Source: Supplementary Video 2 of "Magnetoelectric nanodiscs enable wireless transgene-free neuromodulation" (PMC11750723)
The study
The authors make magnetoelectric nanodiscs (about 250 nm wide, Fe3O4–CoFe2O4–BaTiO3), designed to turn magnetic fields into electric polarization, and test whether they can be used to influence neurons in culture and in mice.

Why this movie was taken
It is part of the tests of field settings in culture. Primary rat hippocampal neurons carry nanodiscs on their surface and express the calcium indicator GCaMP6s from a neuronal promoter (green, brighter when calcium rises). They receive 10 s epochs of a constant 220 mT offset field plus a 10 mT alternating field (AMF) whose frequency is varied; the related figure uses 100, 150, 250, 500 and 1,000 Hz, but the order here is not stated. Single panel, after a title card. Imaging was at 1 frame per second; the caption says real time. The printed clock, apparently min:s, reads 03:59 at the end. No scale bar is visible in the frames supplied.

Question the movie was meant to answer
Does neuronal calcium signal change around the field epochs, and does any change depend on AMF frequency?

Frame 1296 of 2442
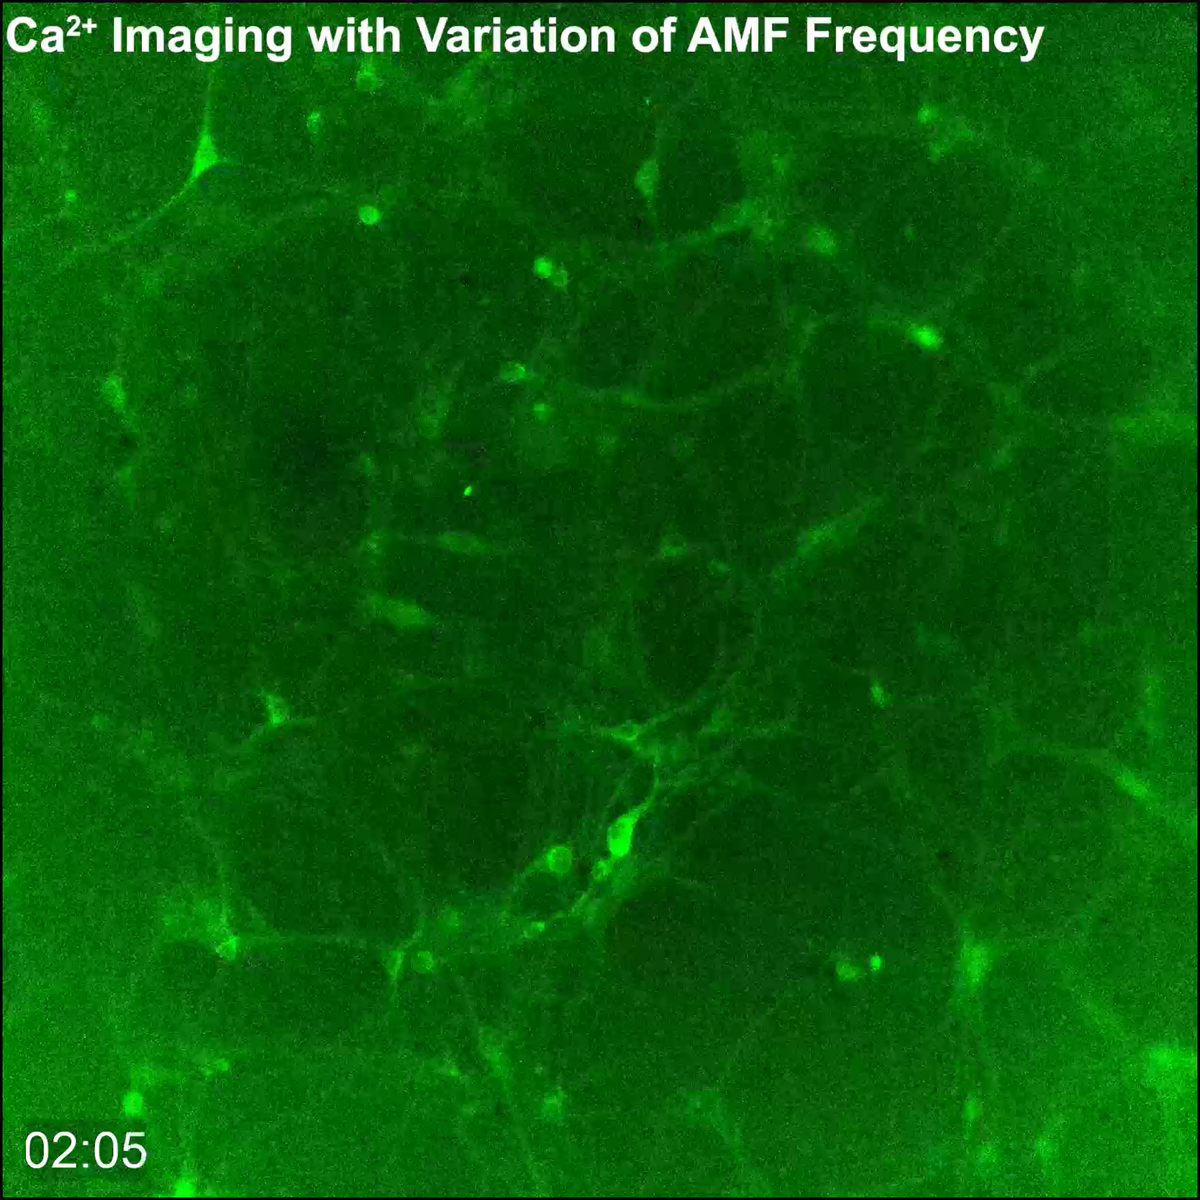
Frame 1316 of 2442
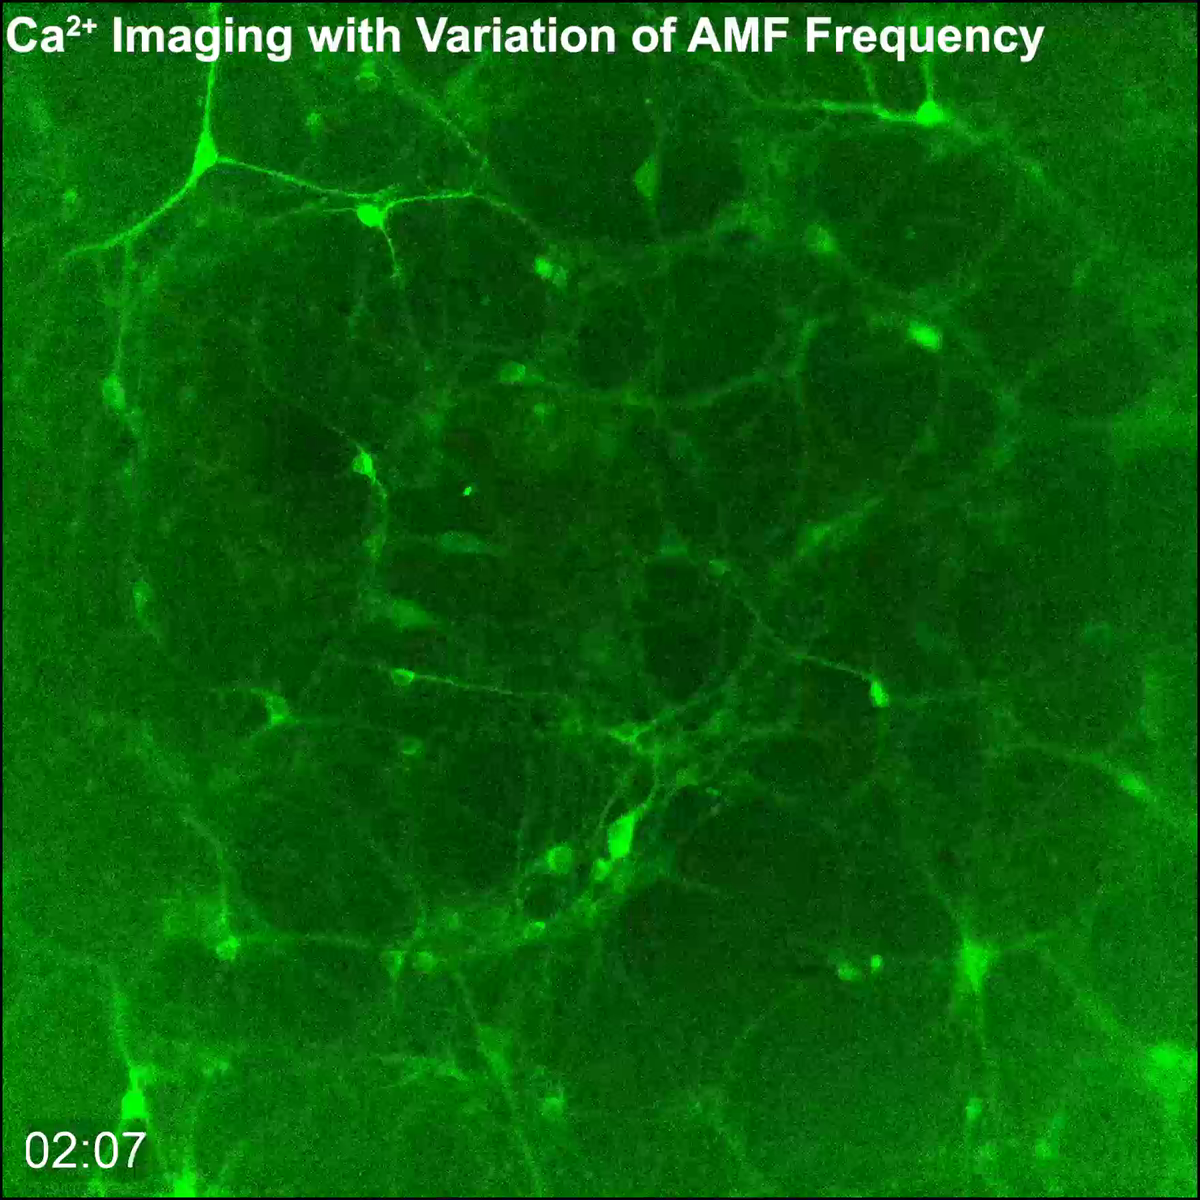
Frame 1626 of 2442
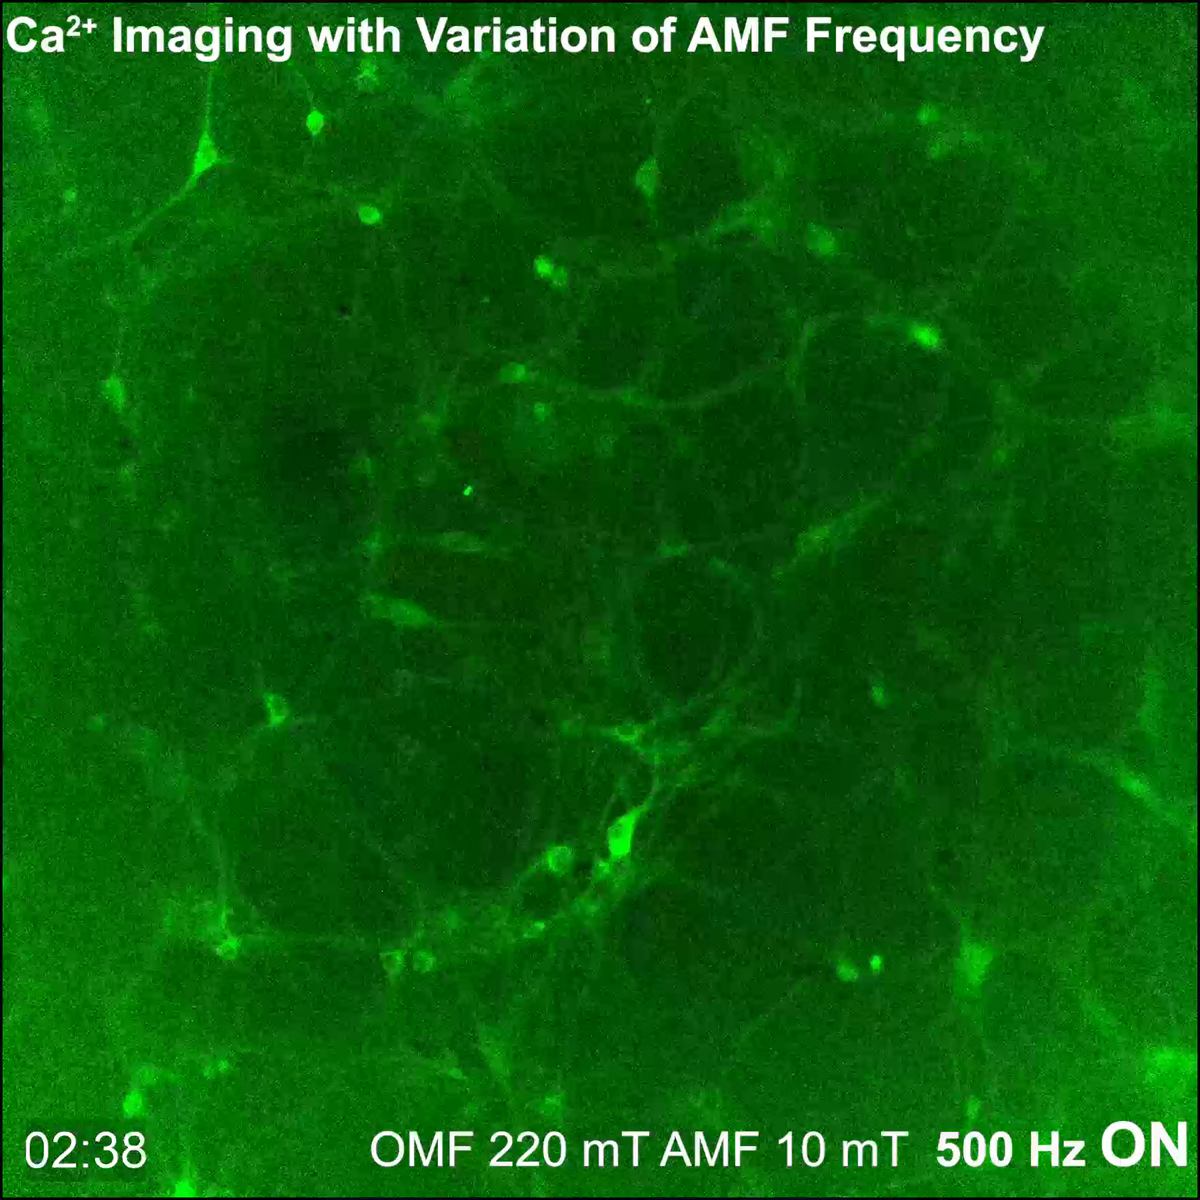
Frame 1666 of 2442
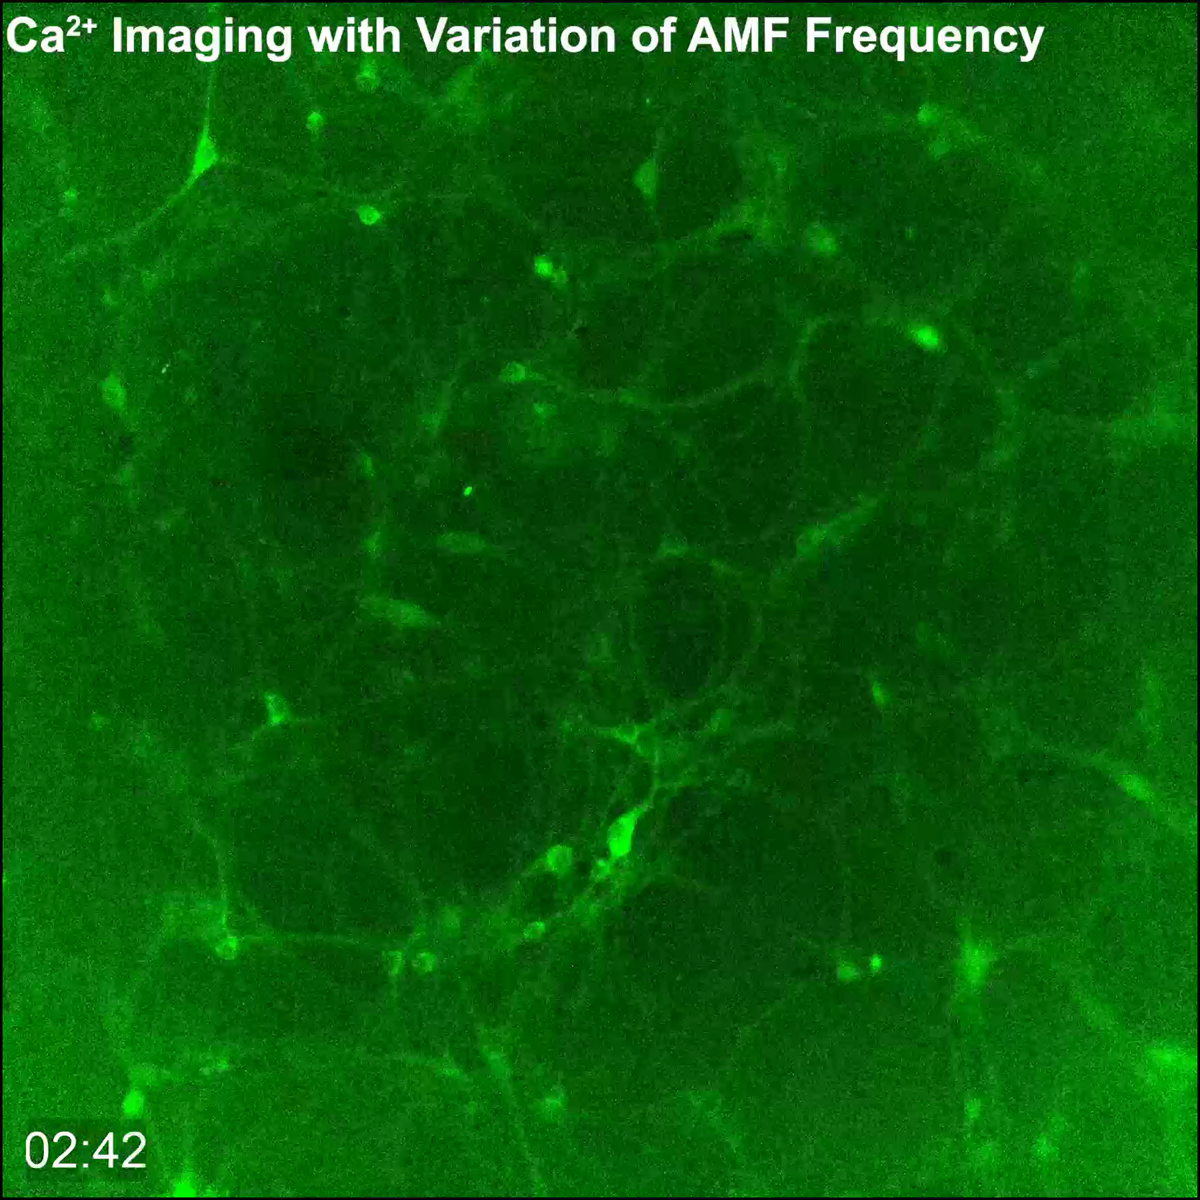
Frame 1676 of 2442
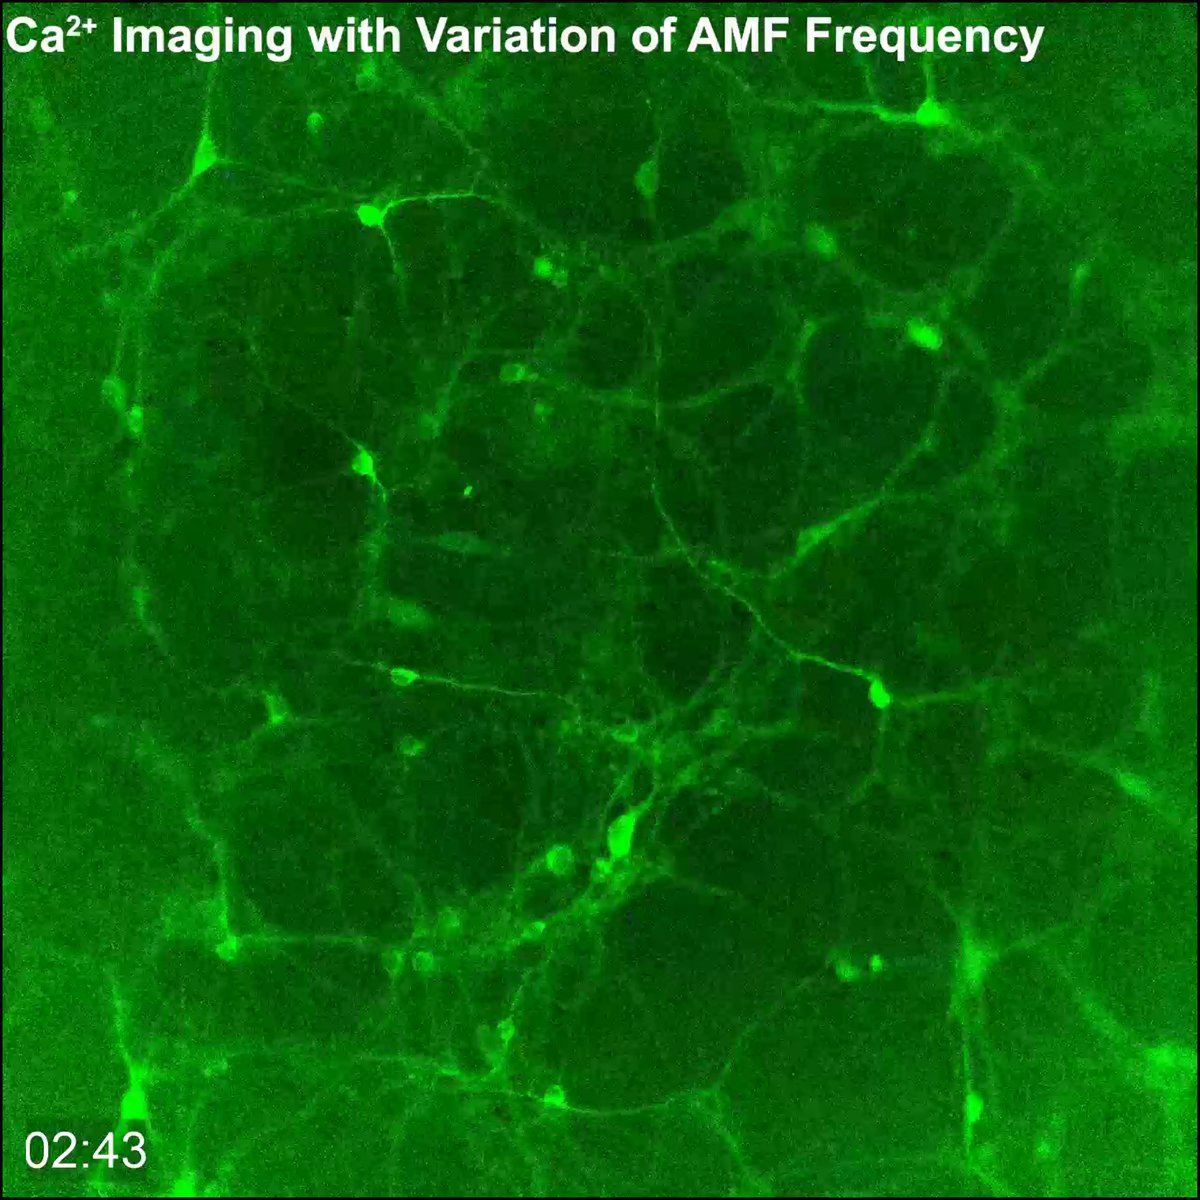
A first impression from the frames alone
A bursting state appears after the 500 Hz epoch, outlasts the fields, and mostly fills field-off time. Seen: two network bursts in the first 162 s, then about eleven from 02:43 to 03:50, almost all with no field marked. Field on-time covers only a small part of this activity. Inference: the culture crossed into a regime in which recurrent synapses repeatedly ignite. Nanodisc exposure could have raised excitability slowly, for example through extracellular potassium, glutamate release, glia or mechanosensitive calcium stores. Spontaneous drift or accumulated light exposure could do the same. A state change would differ in kind from pulse-by-pulse stimulation, and averaging around epochs would hide it.

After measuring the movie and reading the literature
Late cluster of network bursts between field pulses
In one movie of one culture, 11 of 13 network-wide calcium bursts fall in the last 80 seconds, mostly with the magnetic field off, but there is no matched control, so the movie cannot show whether the fields, the particles, the light or ordinary burst clustering caused this.

The deciding tests cannot be run: there is no sham-field or particle-free movie of equal length, frequency always rises with time, and this is one culture. What follows describes that one recording.

The activity is real. Of 13 burst peaks, 11 come between 163 and 230 s; the others are a small event at 1 s, before any field, and one at 128 s. The largest, at 178 s, recruits all 261 structures measured. There are no repeated frames and no drift. A constant random rate does not fit (0 of 1,000 simulations), but the step shrinks from 9.45 to 3.96 with stricter counting, and its time is loose, about 112 to 170 s. 'After 500 Hz' is therefore not established. Ten of eleven late peaks are field-off, but so is 87% of that time. The movie ends 9 s after the last peak, so persistence is unknown.

Calcium returns to its floor between bursts, which speaks against a sustained rise but not against small depolarization. The pre-field event shares part of its spatial pattern with later bursts (0.59 and 0.53 with those at 128 and 163 s after removing the resting image, but only 0.27 with the largest; quiet intervals at most 0.07). Part of the pathway was thus active before stimulation. That recurrent synapses ignite it is inference; the driver is untested.

Is such a step surprising? If bursts naturally cluster, it occurs by chance in 7-28% of windows under the cluster sizes I assumed. Against this, intervals from Video 3 never gave it (0 of 800), and that movie's own windows stay below 3.2. None of the four other culture movies shows an equal step; two show field-off clusters. Particle-free plates are quiet, but only for 150 s under short 150 Hz pulses.

The paper plots the late bursts: Fig. 2d has the same sequence with a 5-6 s offset. The authors call it rebound after conduction block. In favour, bursts follow three of three epochs above 150 Hz and neither lower one. Against, the order is fixed, 250 and 500 Hz begin in silence, and the main burst comes 17-18 s after field-off. Fig. 2d's 100 and 150 Hz responses are nearly absent here (2.3% and 0%); pooling of plates is my inference.

The nearest opened paper, PMC5802926, reports spontaneous superbursts in series in hippocampal cultures; burst-rate drift is documented too. Only the nanodisc setting and one late onset are new. I put a lasting field-induced state at 15% (10% for the rising-frequency version).

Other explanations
1. Rebound after high-frequency block (the authors' reading), about 18%. For: first bursts follow the end of the 250, 500 and 1,000 Hz epochs by about 7-8, 2-3 and 0 s (3 of 3 epochs), and none follows 100 or 150 Hz (0 of 2). Against: order is fixed, so this also fits elapsed time; bursting recurs to 187 s (27 s after the 500 Hz epoch) and 230 s (30 s after 1,000 Hz); the largest peak is 17-18 s after field-off; 250 and 500 Hz epochs begin from silence, so no block is visible; 198 s falls inside the 1,000 Hz epoch.
2. Lasting field/nanodisc-induced change in excitability (potassium, glutamate, glia, calcium stores), about 15%. For: timing; particle-free plates quiet. Against: no calcium floor rise (small depolarization not excluded); exposure and time confounded. Mechanisms wholly untested.
3. Cumulative light as sole cause, about 5%. For: continuous imaging. Against: Supp. Fig. 18d quiet for 150 s; Video 3 returns to quiet. Untested beyond 150 s.
4. Movie artefact, <2%: no repeats, no shift, spatially structured events.

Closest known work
Nearest: PMC5802926 (opened in passages): mature dense hippocampal cultures spontaneously make superbursts of up to 30 s at irregular intervals, which may cluster into series. Same: grouped synchronous events with recurring patterns, no stimulation. Differs: electrodes, 100 ms-scale bursts, no particles or field. Left as new: only the setting (nanodisc-bearing culture, rising-frequency fields) and one late onset.
PMC1800351 (opened in passages): 27 of 28 cortical-culture experiments showed no burst-rate change beyond spontaneous drift after stimulation. Same inferential problem; hour scale, electrodes.
PMC1857824 (opened in passages): broad spontaneous burst sizes in hippocampal cultures; no rate step.
PMC11750723 (source, opened): plots the bursts, reads them as rebound.
PMC13426097 (opened in passages): magnetoelectric particles and static field in cortical slices; no burst-cluster state in the passages read.
PMC8167095 (abstract only): persistent synchronous calcium transients after zero magnesium; different trigger.

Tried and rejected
Repeated frames: none. Drift: none. Sustained calcium rise: not found. Shared pattern as mere brightness: checked, weakened (0.77 to 0.59 for 128 s) but survives. Step size: weakened by stricter counting (3.96-8.4) and by assumed clustered nulls (7-28% by chance), but not reproduced by Video 3 intervals (0 of 800). Onset locking: 4 of 12 peaks within 15 s of an onset here, too few to test; Video 3, 13 of 35 against 24% of time covered, which leans towards some field effect there; 9-frame sampling may miss short events. Video 4 events too noisy for rates. Fig. 2d was compared by eye only, as figures are not in the sandbox. Cannot be run: sham, particle-free, randomized order, longer recording.

